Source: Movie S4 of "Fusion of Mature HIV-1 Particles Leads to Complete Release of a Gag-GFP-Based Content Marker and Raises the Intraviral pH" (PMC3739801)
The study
The authors make HIV-1-core pseudoviruses carrying fluorescent markers and track single particles to test whether a fluorescent content marker is a reliable readout of virus-cell fusion.

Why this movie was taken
It is a close view of a few particles in a synchronized fusion experiment. Pseudoviruses bearing the ASLV-A envelope protein, which needs receptor and acidic pH to fuse, were taken up by CV-1 (African green monkey kidney) cells expressing the receptor TVA950, for 40 min at 37°C in 70 mM NH4Cl, which keeps endosomes neutral and blocks fusion. NH4Cl is then replaced locally by HBSS, which lets endosomes acidify, and restored after about 2-3 min. Green: YFP-Vpr, a viral core marker, dimmer in acid. Red: Gag-iCherry, the content marker, largely pH-insensitive. Overlap looks yellow. The two channels are taken one after the other, so fast-moving particles may show separated colours. Circles and text are the authors' annotations. One panel; no clock; frame interval not stated. Scale bar 8 µm according to the caption.

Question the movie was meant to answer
How do the red and green signals of individual particles behave as NH4Cl is removed and returned, and do particles differ?

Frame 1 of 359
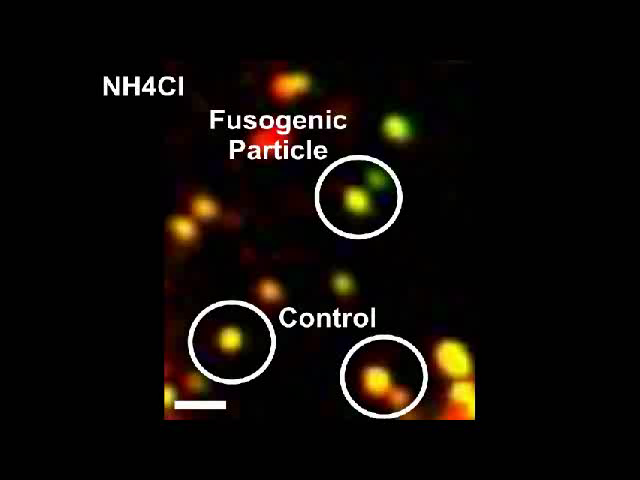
Single pseudoviruses are being held, primed but unfused, inside CV-1 endosomes that NH4Cl keeps neutral. The cells themselves are unlabelled, so only virus-associated markers show. TVA950 binds ASLV-A Env and carries the virus into endosomes; receptor binding is known to prime Env, and acid then drives its refolding to merge the viral and endosomal membranes.

YFP-Vpr marks the core and also reports the pH around it, because protons leak across the viral membrane. Gag-iCherry supplies the content signal: in mature particles, protease probably frees much of the mCherry from Gag, so it could escape through a fusion pore that the core-bound Vpr cannot quickly leave. Removing NH4Cl will test whether acidification dims YFP-Vpr, and whether some particles lose iCherry while others keep it.

For now, the main particle in each circle carries both markers, as expected of intact virions, and YFP-Vpr is bright, consistent with neutral interiors. The marker ratio already varies: the fusogenic particle has a weak neighbour dominated by YFP-Vpr, while one control has an iCherry-rich neighbour. Such differences probably reflect uneven packaging or maturation, although sequential channel capture can separate the signals of moving particles. The "fusogenic" label is the authors' hindsight; no fusion is visible yet.

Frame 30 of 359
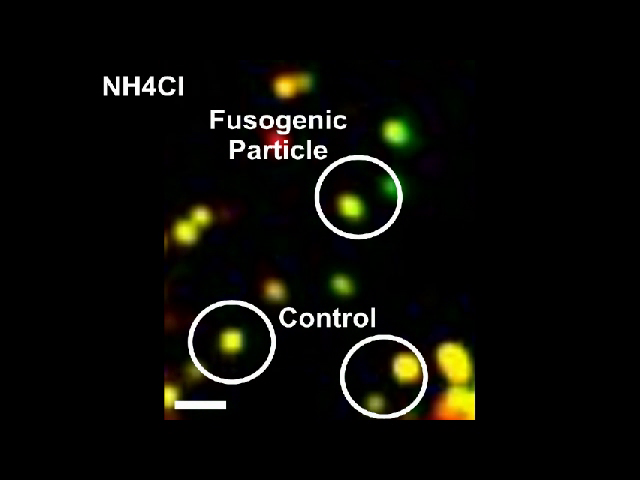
Neutral endosomes still hold the primed viruses unfused, while the cell keeps moving some of these compartments. The fusogenic particle and both controls retain YFP-Vpr and Gag-iCherry, with no abrupt content loss. That fits the NH4Cl block: receptor-primed Env still lacks its acid trigger.

The right-hand control stays nearly still, then travels about 5 µm late in the interval, leaving its faint neighbour behind. Such a pause and run suggests motor-driven endosome transport, probably along microtubules. Its markers briefly separate during the run but overlap again afterward, so sequential capture explains the split, not content release. The other control hardly moves, and the weak Vpr-dominated neighbour drifts away from the fusogenic particle, showing they were separate.

Several particles shift modestly toward YFP-Vpr, probably through iCherry bleaching; a small pH rise is possible. The control's neighbour now looks more balanced, weakening my earlier packaging or maturation explanation for its iCherry-rich appearance.

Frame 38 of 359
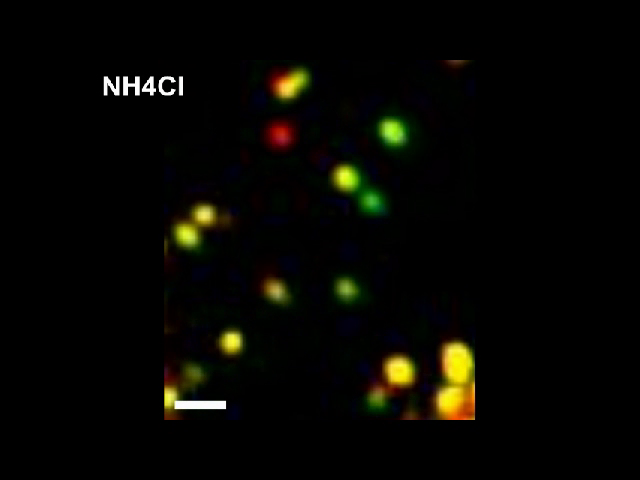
Fusion remains blocked in NH4Cl, while the cell's transport machinery now moves the fusogenic particle's endosome. After sitting still, this compartment travels about 4-5 µm within only a couple of new image captures, probably driven by motors on microtubules. Mid-run, the virus looks briefly as if it has lost its content, with YFP-Vpr trailing and Gag-iCherry leading along the path. The two markers then overlap again with iCherry still strong, so the virus stayed intact and simply moved between the sequential channel captures.

The weak Vpr-dominated neighbour shifts the opposite way and ends up beside it, which supports the view that the two ride in separate carriers. The left control stays put, and the right control wanders slightly.

An iCherry-only spot is now clear near the fusogenic particle. Acid quenching is unlikely in neutral endosomes, so it probably lacks YFP-Vpr, and neither it nor the Vpr-dominated spot can serve as a two-marker fusion reporter.

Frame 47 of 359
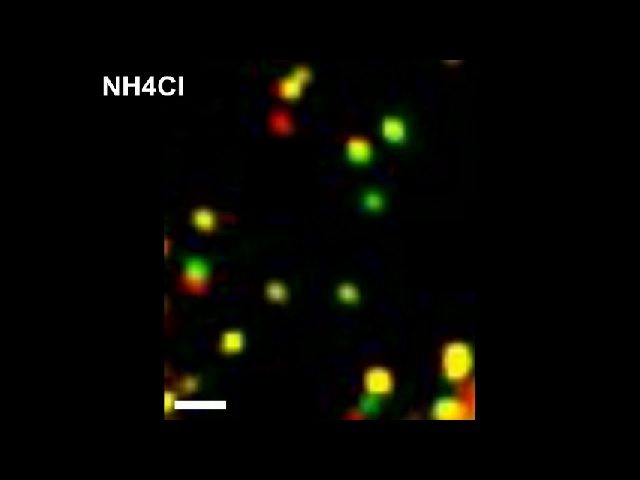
NH4Cl still keeps the endosomes neutral and the viruses unfused, while the cell carries several of them in different directions. The virus followed as fusogenic pauses, then runs nearly 5 µm away from its weak Vpr-dominated neighbour, which barely moves, so the two must occupy separate carriers. On the left, one of two adjacent viruses runs about 6 µm the opposite way while its partner stays, again showing that closely spaced particles need not share an endosome.

In both runs Gag-iCherry leads and YFP-Vpr trails. Because the split reverses with travel direction, it reflects sequential capture, not a fixed channel offset or content escape. The fusogenic virus largely regains overlap as the run ends and keeps its iCherry; the left one is still split. Such pause-and-run motion is probably microtubule-based, and continues despite neutralization.

The iCherry-only spot shifts about 2 µm without a visible YFP-Vpr companion, supporting a true lack of detectable Vpr.

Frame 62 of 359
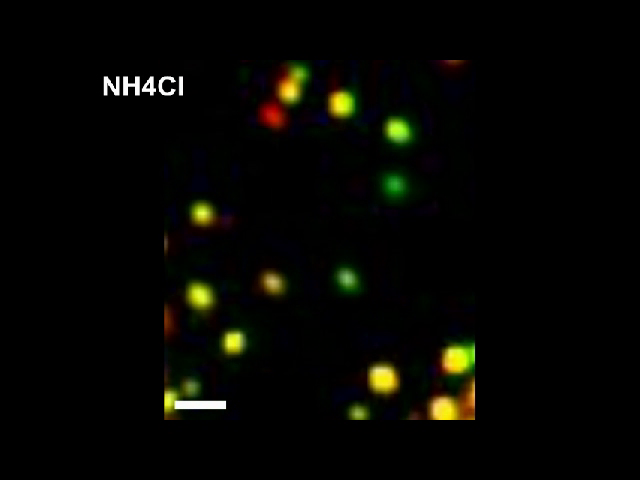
Neutralized endosomes still keep the viruses unfused, while the cell moves them in bursts. The virus I take to be the fusogenic one first edges close to a Vpr-rich particle, then jumps about 6 µm away between successive images and turns to travel another 3 µm sideways. Both markers overlap before and after the jump, so its content is retained. Motor-driven transport, probably on microtubules, fits better than diffusion for so abrupt a step.

The left virus that was split has regained overlap and stays that way, completing the evidence that its apparent separation was sequential capture, not release. A small particle near the large bright one rejoins its two signals similarly.

The weak Vpr-dominated neighbour is not simply static: it moves about 5 µm, then partly returns, still with little iCherry. The iCherry-only spot still shows no YFP-Vpr. Because these unequal markers persist without acid, they probably reflect composition rather than fusion. Slight colour shifts in dim particles remain ambiguous.

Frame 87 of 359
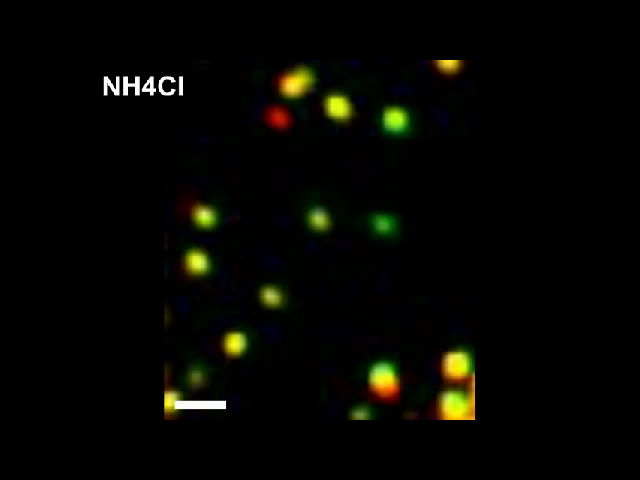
The endosomes remain neutral and the viruses unfused, and the cell is now hauling some carriers farther than before. One left-hand virus runs about 9 µm up to a neighbour, then backs off about 4 µm. Both particles stay distinct, so the approach did not end in merging, and the reversal suggests opposing motors, probably kinesin and dynein, on the same carrier. A central Vpr-rich particle waits, then runs about 11 µm. In both runs Gag-iCherry leads and YFP-Vpr trails, and the markers overlap again afterward, so no content was released.

The central particle carries iCherry throughout and looks only somewhat more balanced after its run. Focus or capture timing may therefore shift the ratio, and not every Vpr-rich signal reflects composition. The other weak Vpr-rich particle drifts about 6 µm without clear iCherry, and the iCherry-only spot still lacks Vpr.

The large bright particle, the right-hand control, has just split its markers, but with fusion blocked, motion between captures is likelier than content loss.

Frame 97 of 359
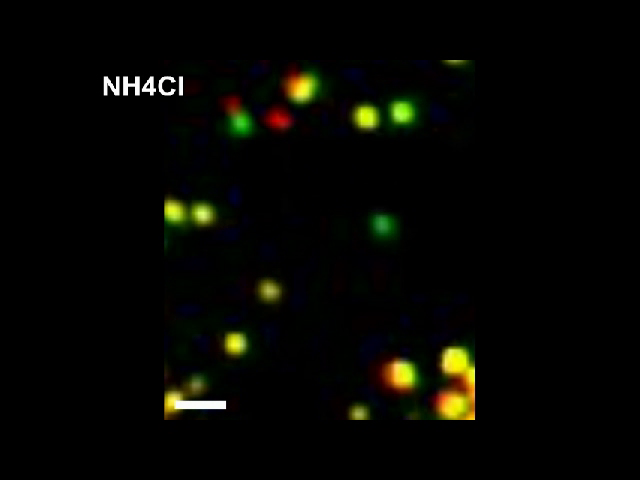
NH4Cl still keeps the viruses unfused, but the cell now carries a central two-marker virus about 20 µm in successive bursts. It starts with a short step of roughly 3 µm, then makes longer jumps that bring it close to the iCherry-only spot. This persistent, accelerating travel strongly suggests motor transport, probably along microtubules. In both longer jumps Gag-iCherry lies 3-4 µm ahead of YFP-Vpr. The markers are still apart at the end, so this is probably sequential capture, with rejoining yet to confirm it.

The fusogenic virus also jumps nearly 5 µm, splitting and rejoining its markers, and stops beside a Vpr-rich virus, forming the upper pair. One left-hand virus closes about 7 µm on its neighbour until they touch, then moves past and separates. Their endosomes made contact without lasting coalescence.

The large bright particle regained overlap with its iCherry intact, supporting motion rather than release. It now splits again with iCherry behind its net displacement, perhaps because it reversed between captures or holds several viruses. The weak Vpr-rich particle barely moves, and the iCherry-only spot still lacks Vpr.

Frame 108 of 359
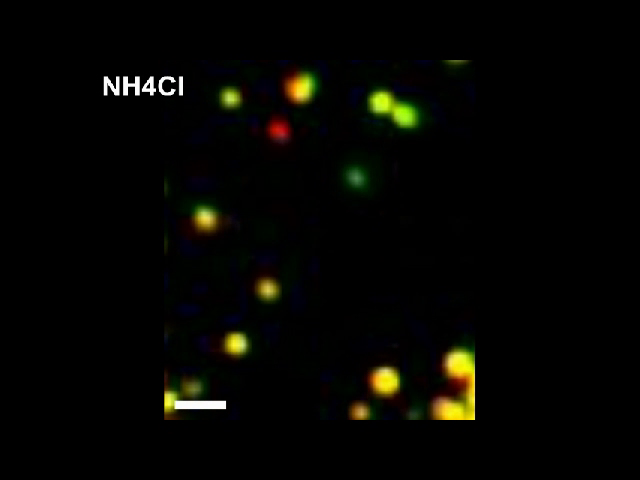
NH4Cl still blocks fusion, and cell transport again produces false "content loss" that reverses. The central virus that ran about 20 µm has stopped with YFP-Vpr and Gag-iCherry overlapping, so that split was sequential capture. The fusogenic virus, now the more iCherry-rich member of the upper pair, jumps about 4-5 µm, splits, then rejoins and ends touching its Vpr-rich neighbour. Its iCherry lies to one side rather than ahead, so it probably reversed between captures.

The large bright particle moves about 3 µm to where its iCherry lay and largely regains overlap, favouring my reversal explanation over several viruses.

The particle above the iCherry-only spot is different: it barely travels, yet its iCherry stays offset in every capture. It probably contains two close particles, one iCherry-rich.

The weak Vpr-dominated particle speeds up over about 9 µm without a separate iCherry signal, supporting a real deficit. One of the left pair leaves after contact: Vpr appears at the field edge, and the remaining virus does not gain its partner's signal, so exit is likelier than coalescence.

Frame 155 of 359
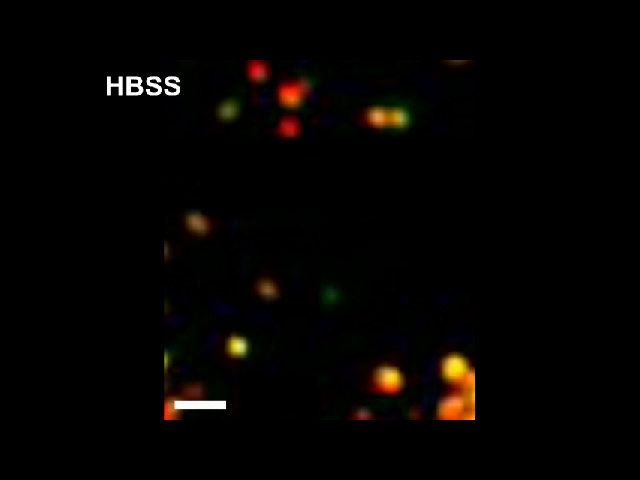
Removing NH4Cl is letting the endosomes acidify, and protons are now reaching the viral cores. YFP-Vpr dims in most two-marker particles while Gag-iCherry falls much less, so their balance shifts toward iCherry, as expected for acid quenching in intact viruses. The fusogenic virus and the large control each lose roughly 40-45% of their Vpr signal. No clear abrupt iCherry loss, and so no content release, is visible yet.

Acidification looks uneven. Two left-hand viruses shift early, a few captures before the t = 60 s label, so the medium change may precede the label or some bleaching may contribute. The upper pair follows later, its fusogenic left member ending more iCherry-rich than its right. The lower-left control changes least: its Vpr falls by about a quarter, only somewhat more than its iCherry, so its compartment has probably acidified little so far.

The iCherry-only spot barely changes. Just above it, the offset particle becomes iCherry-dominated and shows a fainter companion, supporting two particles. A new iCherry-dominated spot nearby could be quenched or Vpr-deficient.

The weak Vpr-rich particle dims too, turns, and covers about 30 µm of path before pausing, so transport continues during acidification.

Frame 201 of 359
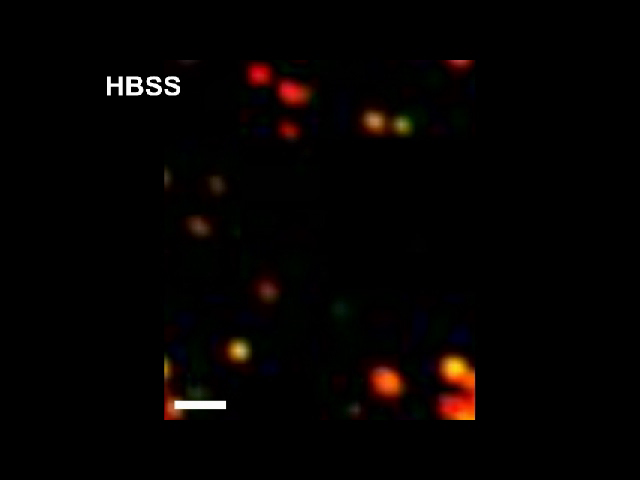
Endosomal acidification continues, and the viral cores still sense it: YFP-Vpr dims further while Gag-iCherry stays in place. The large bright particle becomes markedly richer in iCherry, the offset particle near the iCherry-dominated group shifts more slightly, and the two left-hand viruses dim and shift the same way. Gradual quenching in intact virions fits best. Their slight iCherry decline suggests bleaching or focus drift.

The lower-left control remains the most Vpr-bright, but it too is dimming slowly, to about 60% of its NH4Cl level, so its compartment acidifies less or later rather than not at all. The right member of the upper pair starts Vpr-rich and loses about a third of its Vpr gradually. Its fusogenic partner briefly looks Vpr-rich, then regains its iCherry balance, so it did not release content. No particle shows a clear, lasting, abrupt iCherry loss yet.

A Vpr-rich virus travels about 11 µm, mostly early, and becomes more balanced as Vpr fades. Its markers then separate and rejoin, showing it does carry iCherry. The central Vpr-only particle nearly fades out without revealing any.

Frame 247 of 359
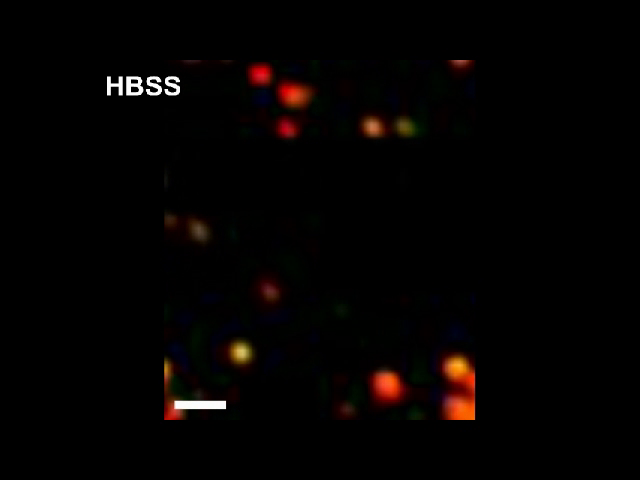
Acidification appears to be approaching a plateau: most viruses keep their acid-shifted marker balance, and none shows an abrupt, lasting iCherry loss. The bright particle at the right edge still drifts toward iCherry, while the large control has nearly levelled off, consistent with YFP-Vpr quenching inside intact virions.

In the upper pair, the right member keeps dimming gradually, without any step, which fits slow acidification, with bleaching also possible. Its fusogenic partner's balance fluctuates reversibly, and their signals briefly run together, then separate. The lower-left control holds at somewhat over half its NH4Cl Vpr level, so its surroundings are probably only mildly acidic.

The cell still moves endosomes: one left-hand virus travels roughly 9 µm, passing its partner without merging, then pauses at the field edge with both markers. The Vpr-only spot hovers at the limit of detection. Acid exposure alone has therefore not produced synchronous content release. Nor does any tracked virus show a lasting Vpr jump, which a pore that opened without losing content would be expected to cause as the core met neutral cytosol.

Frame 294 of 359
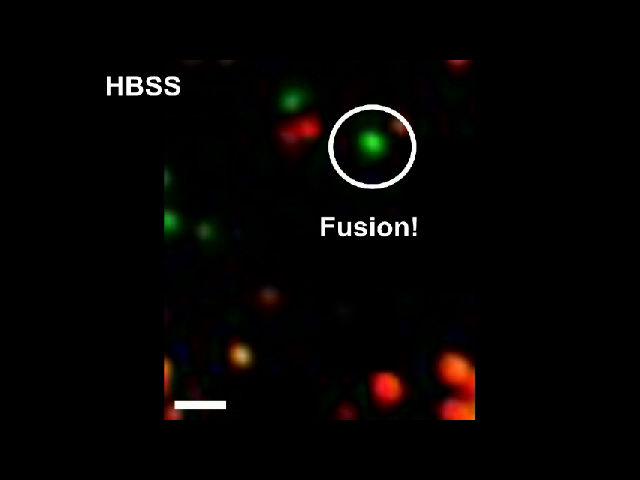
Acid-triggered Env has now opened a fusion pore between the circled virus and its endosome, apparently in two steps. This is the followed fusogenic virus, until now acid-quenched. Its YFP-Vpr first doubles within one capture while most Gag-iCherry remains. Three captures later, about 7 s by the time labels, iCherry halves and Vpr jumps again; iCherry then sinks to about a fifth, and both changes persist. Probably a narrow pore first joined the core to near-neutral cytosol and then widened enough for free iCherry to escape. Small, long-lived pores are known for this Env in endosomes (PMC3024281). Its neighbour, about 5 µm away, stays iCherry-rich and dim, which argues against bleaching or general neutralization.

Fusion is asynchronous. The virus parked at the field edge turns strongly Vpr-rich as its iCherry falls. In the iCherry-rich cluster, the offset particle gains Vpr in one capture and then lacks iCherry, while a separate iCherry-rich particle moves off. Both are probable fusions. A left-hand virus differs: it had lost most iCherry in a single capture, yet its Vpr stays dim, so content may have leaked while the core remained in acid.

The large control keeps its acid-shifted balance, and the lower-left control dims further: acid alone does not guarantee content release.

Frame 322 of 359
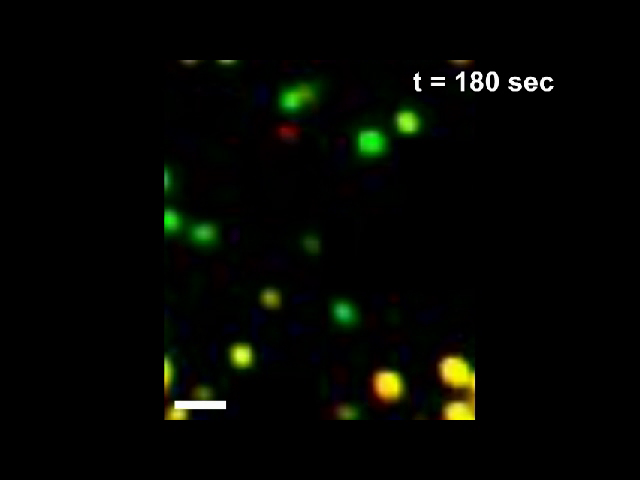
NH4Cl appears to be back, and endosomes re-neutralize almost at once. Soon after the t = 180 s label appears, YFP-Vpr brightens sharply within one capture in many viruses that kept Gag-iCherry, including the fused virus's neighbour, the large control and the lower-left control, which more than doubles. NH3 probably enters endosomes and absorbs protons, and the virus interior follows. Those viruses were therefore quenched but intact by the content marker. The fused core, already bright, brightens only by about a fifth and regains no iCherry, consistent with permanent release. The probable fused cores at the field edge and in the cluster brighten more, also without iCherry.

The faint left-hand Vpr particle brightens about fourfold but regains no iCherry. Its core had probably stayed in acid after losing content, so leakage or lysis inside the endosome fits better than fusion. The central Vpr-only spot recovers too. One iCherry-only spot stays without Vpr, confirming a true deficit.

One bottom-corner particle regained Vpr in a single capture before the switch while keeping iCherry, and its neighbours stayed quenched. A pore too small to pass content, or trapped content, would explain this; early neutralization or a new arrival at the field edge remain possible. An iCherry-rich particle ran about 20 µm, paused, then vanished from its site, so its quenching remains untested.

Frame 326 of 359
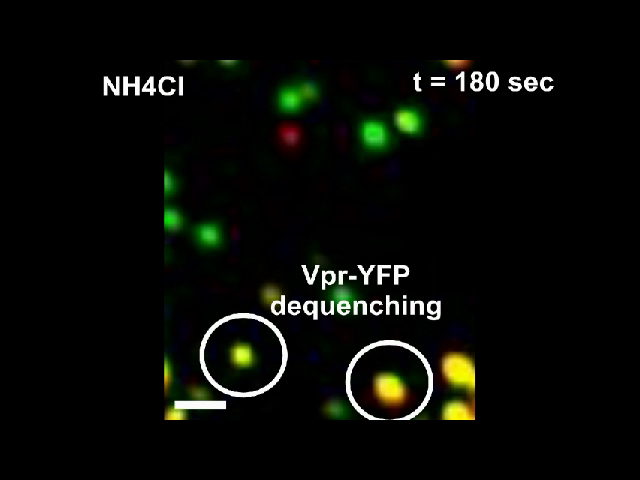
Restored NH4Cl is holding the endosomes neutral, and the viruses' markers have largely settled after the rapid recovery already described. Little new happens here, because the movie pauses for labels before one further capture. The two circled controls, the lower-left virus and the large bright particle, keep strong Gag-iCherry beside recovered YFP-Vpr, with no clear further change in balance, so most of their dequenching was complete within a capture or so. Reversible recovery with retained content is what an acidified virus with no content-releasing pore should show.

The authors mark both circled viruses as "dequenching". The lower-left one had dimmed less than the large one, so its compartment was probably less acidic or acidified later.

The fused core drifts about 1 µm and regains no iCherry, so its loss remains permanent where its neighbour's content persists. The iCherry-only spot still gains no Vpr. A faint central particle almost vanishes; leaving focus is likelier than fusion, since both markers fade.

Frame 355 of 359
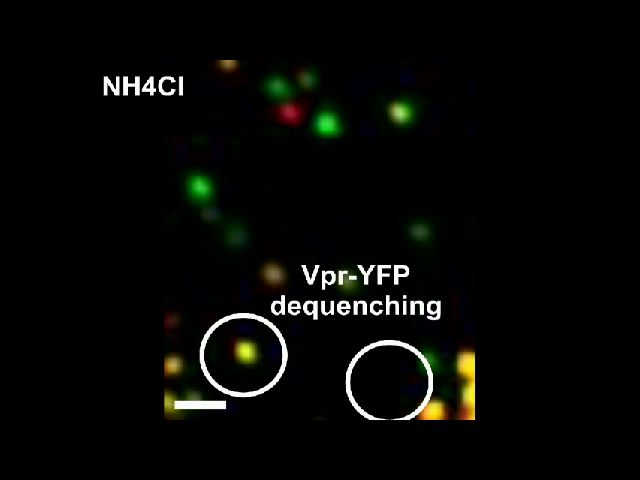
With NH4Cl still neutralizing endosomes, the cell keeps moving viruses that no longer change much in marker balance, so the recovery from acid looks complete. Until the last image the circled controls stay in place with YFP-Vpr and Gag-iCherry overlapping. The fused core moves right past its intact neighbour and on to the upper field edge, roughly 11 µm in all, regaining no iCherry. The neighbour stays where it was and keeps its content, so the two are not tethered and their difference outlasts neutralization.

A central Vpr-dominated particle and a dim two-marker one travel about 20 µm in the same direction, probably along microtubules. The dim particle's return supports my focus explanation for its fading, against fusion.

In the last image many viruses have shifted and several have dimmed, but the left control has barely moved, so this is not a uniform field shift; a longer gap is possible. The large control has left its circle, and a similar two-marker particle lies about 8 µm away, so transport is likelier than fusion. The bright Vpr-only particle now near the iCherry-only spot is nearer to the central traveller's previous position than to the fused core's, so the traveller is the likelier identity.

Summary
Receptor-primed ASLV-A pseudoviruses wait in CV-1 endosomes until acid triggers Env to open a fusion pore. Labels mark 60 s and 180 s, which puts captures about 2 s apart. With NH4Cl present (frames 1-108), two-marker viruses stayed intact while the cell moved their carriers in bursts, probably along microtubules. Markers split during runs because of sequential capture, then rejoined. After NH4Cl removal (by frame 155), YFP-Vpr dimmed unevenly through about frame 247 while Gag-iCherry largely persisted, consistent with protons reaching intact viral interiors. Between frames 247 and 294 the followed virus's Vpr jumped first; about 7 s later it abruptly lost iCherry and Vpr rose again. Content probably escaped through a widening pore into near-neutral cytosol. Two other viruses probably fused in the same period. By frame 322, restored NH4Cl had brightened YFP-Vpr sharply in acid-dimmed viruses that kept iCherry, including both controls. The fused core regained no iCherry and moved past its neighbour to the field edge; after the last image's displacements (frame 355) its identity and the large control's are uncertain.

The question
The movie answers it clearly for a few particles, and only partly for the population. Most followed viruses dim in YFP-Vpr and keep iCherry in HBSS (frames 155-294), then recover Vpr with NH4Cl (322-326): reversible quenching without content release. The fusogenic particle differs: it first becomes acid-quenched, then regains Vpr and lastingly loses iCherry while still in HBSS (294). Its neighbour about 5 µm away stays dim and iCherry-rich, so bleaching or general neutralization does not explain the change. Two mismatches show that neither marker suffices alone: a left-hand virus lost iCherry while its Vpr stayed acid-dim until NH4Cl returned, and a bottom-corner particle regained Vpr in HBSS while keeping iCherry. Frames 97-108 show why brief separation is not fusion. Fusion frequency cannot be judged from so few particles.

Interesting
1. The followed virus's Vpr rose about three captures before its iCherry fell. A narrow pore may pass protons before it widens enough for protein; small, long-lived ASLV-A pores are known from endosomes (PMC3024281). Confidence is high for the order, moderate for the cause. Test: image faster with content markers of different sizes.

2. The two markers can disagree. The bottom-corner particle may have fused with content trapped in an immature core or behind a small pore, whereas the left-hand virus may have leaked content inside an acidic endosome. Confidence is low, since the first lies at the field edge and the second is dim. Test: add an independent cytosolic-entry reporter, compare protease-inhibited virus, and use fusion-defective Env.

3. Acidification and fusion differ between neighbours. The lower-left control lost Vpr more slowly and less than the large one, and the fused virus's neighbour was strongly quenched but kept its content. Compartment maturation and the number of primed Env could set separate delays. Confidence is high for the difference, low for the cause. Test: co-image Rab5, Rab7 and a pH-insensitive Env label while tracking each virus's pH.

